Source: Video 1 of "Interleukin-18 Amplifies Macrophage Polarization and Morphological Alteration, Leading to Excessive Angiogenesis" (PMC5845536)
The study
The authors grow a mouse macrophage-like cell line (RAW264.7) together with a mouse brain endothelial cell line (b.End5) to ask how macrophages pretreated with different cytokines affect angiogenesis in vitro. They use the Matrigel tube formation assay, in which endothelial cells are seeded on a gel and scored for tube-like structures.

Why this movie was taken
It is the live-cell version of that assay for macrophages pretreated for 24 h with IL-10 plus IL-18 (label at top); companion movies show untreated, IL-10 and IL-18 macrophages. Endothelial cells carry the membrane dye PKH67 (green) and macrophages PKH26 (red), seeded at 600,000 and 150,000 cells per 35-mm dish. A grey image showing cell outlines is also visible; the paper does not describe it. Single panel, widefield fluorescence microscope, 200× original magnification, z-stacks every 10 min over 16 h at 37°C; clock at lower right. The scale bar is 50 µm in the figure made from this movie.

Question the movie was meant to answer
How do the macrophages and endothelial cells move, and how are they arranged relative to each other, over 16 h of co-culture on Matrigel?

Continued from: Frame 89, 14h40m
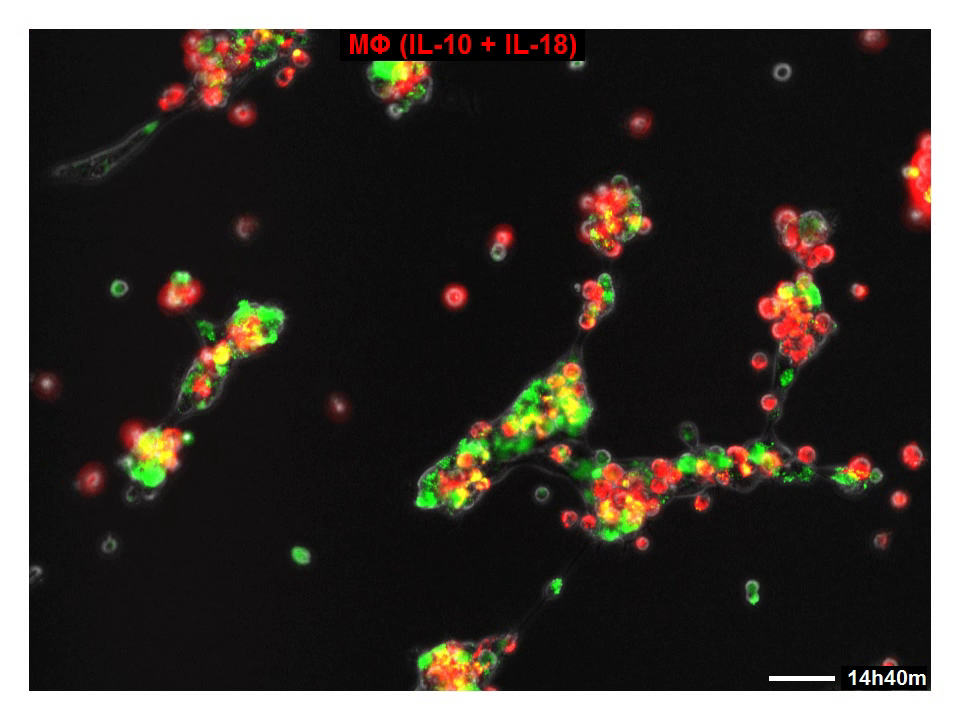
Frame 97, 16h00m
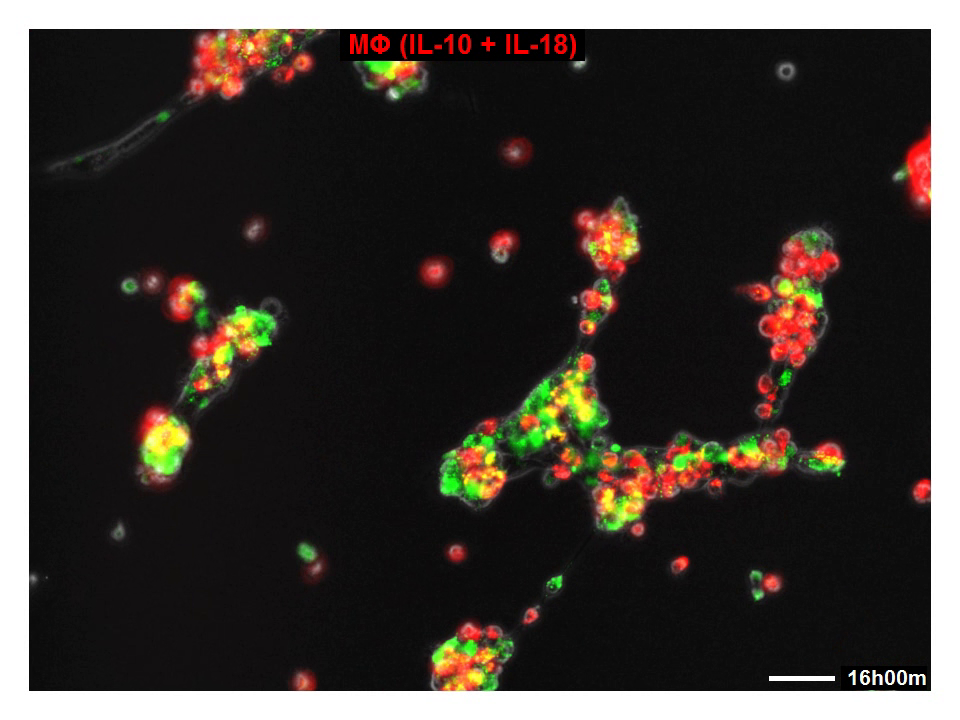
The endothelial cells end the movie still contracting: cords become shorter and more clumped without keeping an open mesh. The central strand's free end draws in by about 20 µm and rounds up, and the lower cord's right end retracts by roughly 25 µm. The faintly stained cell that extended a tail earlier merges into this cord by about 15h20m. The upper cluster descends about 20 µm and all but meets the outpost by 15h50m, with macrophages and stretched outlines between them, and the right-hand column's two parts pack together. Isolated cells shift much less, so pull along adhesions probably drives this. At upper left, the cord thins while its tip holds, consistent with stretching from a remaining anchor.

Below the column, the outlined edges of the column's tail and the lower cord's peak come together from about 15h00m, so thin endothelial material probably now joins them. Macrophages line up along this bridge by 15h50m, but their row opens again at 16h00m while faint outlines remain, so they do not make up the link on their own. Another macrophage stays on the line below the large cluster from about 15h10m. Macrophages therefore remain mobile but concentrated on endothelial structures; this movie alone cannot show whether they shape the contraction.

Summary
The endothelial cells assemble by gripping the Matrigel, elongating, joining and pulling on one another, while the macrophages crawl over the gel and collect on them. At 0h00m both types are mostly round and intermixed. By 2h00m macrophages are already gathering on largely stationary endothelial cells. From about 3h10m endothelial clumps fuse and stretch into cords, and by 5h00m–7h00m these link into a branched central network, although some links fail and one re-forms. One small mesh, about 20 µm wide, appears to close at about 6h20m but fills in from 7h20m. From then to about 12h50m the layout mostly holds while cords tighten, and some fine lines gain cells. After that, contraction dominates: by 16h00m cords are shorter and thicker, clusters are compact, and no open mesh survives. Actomyosin pull exceeding gel adhesion probably explains this, though force was not measured; on Matrigel other cells also condense by myosin II-dependent contraction, long narrow strands break and retract, and sparse seeding leaves isolated clusters [PMC6834294]. Macrophages are often ragged and polarised between about 2 and 6 h, later mostly rounded, and stay mobile but concentrated on endothelial structures.

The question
The movie answers this clearly for arrangement and partly for movement. Isolated macrophages crawl throughout, by at least 3–5 µm every 10 minutes, and many exchange positions, whereas isolated endothelial cells shift by only 1–2 µm and the rest later move mainly by elongating, joining and contracting together. The types start intermixed (0h00m), with no more contact than chance; macrophages then decorate endothelial clumps and junctions (5h00m), occupy links between them (8h20m, 11h10m) and finally crowd most clusters and cords, with few left isolated (16h00m). Several links persist or form without a resident macrophage, so sustained contact is not needed there. Chemoattraction versus random encounter and sticking is unresolved. In the companion movies, untreated, IL-10 and IL-18 macrophages also gather on endothelial cells well above chance and cords also compact, so neither behaviour is specific to IL-10 plus IL-18. With one field per condition, differences in network size cannot be assigned to the cytokines.

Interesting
1. Fine lines come before some cell bridges: the spindle cell below the right-hand column elongates along one (8h20m–11h10m) and becomes the column's tail, and outlined endothelial edges close the lower part of the same line by about 15h00m. The lines could be taut gel or thin processes guiding joining. I am fairly sure of the order, unsure of their nature. Image labelled laminin with an endothelial membrane reporter, and cut lines by laser.

2. Some macrophages probably acquire endothelial material: one crawls free carrying a compact PKH67 spot (11h20m–11h50m). This could be nibbling, vesicle uptake or debris clearance, and loose PKH67-bright debris lay nearby. RAW264.7 cells can strip dye-labelled membrane from antibody-coated B cells, but that transfer needed the antibody [PMC3022012]. Confidence is moderate for uptake, low for its source. Use genetically encoded membrane reporters, confocal imaging and uptake inhibitors.

3. One macrophage below the central strand holds the same small PKH67-marked cell from 0h00m to about 6h30m while that cell moves roughly 20 µm and a faint neighbour stretches into a lasting link. The macrophage may capture and deliver endothelial cells, but the link forms by endothelial stretching and the cell keeps moving after the macrophage leaves. I am sure of the contact, unsure of the cause. Remove the macrophage by laser before 4h20m and see whether the link still forms.

4. The upper-left cord, nearly macrophage-free along most of its length, stays thin and extended to 16h00m apart from a limited retraction of its tip, while macrophage-crowded structures compact; the outpost also rounds after macrophages gather. Macrophages might promote contraction or detachment, or simply collect on retracting cells. Confidence in causation is low. Vary macrophage number, compare endothelial cells alone, inhibit myosin and measure traction.

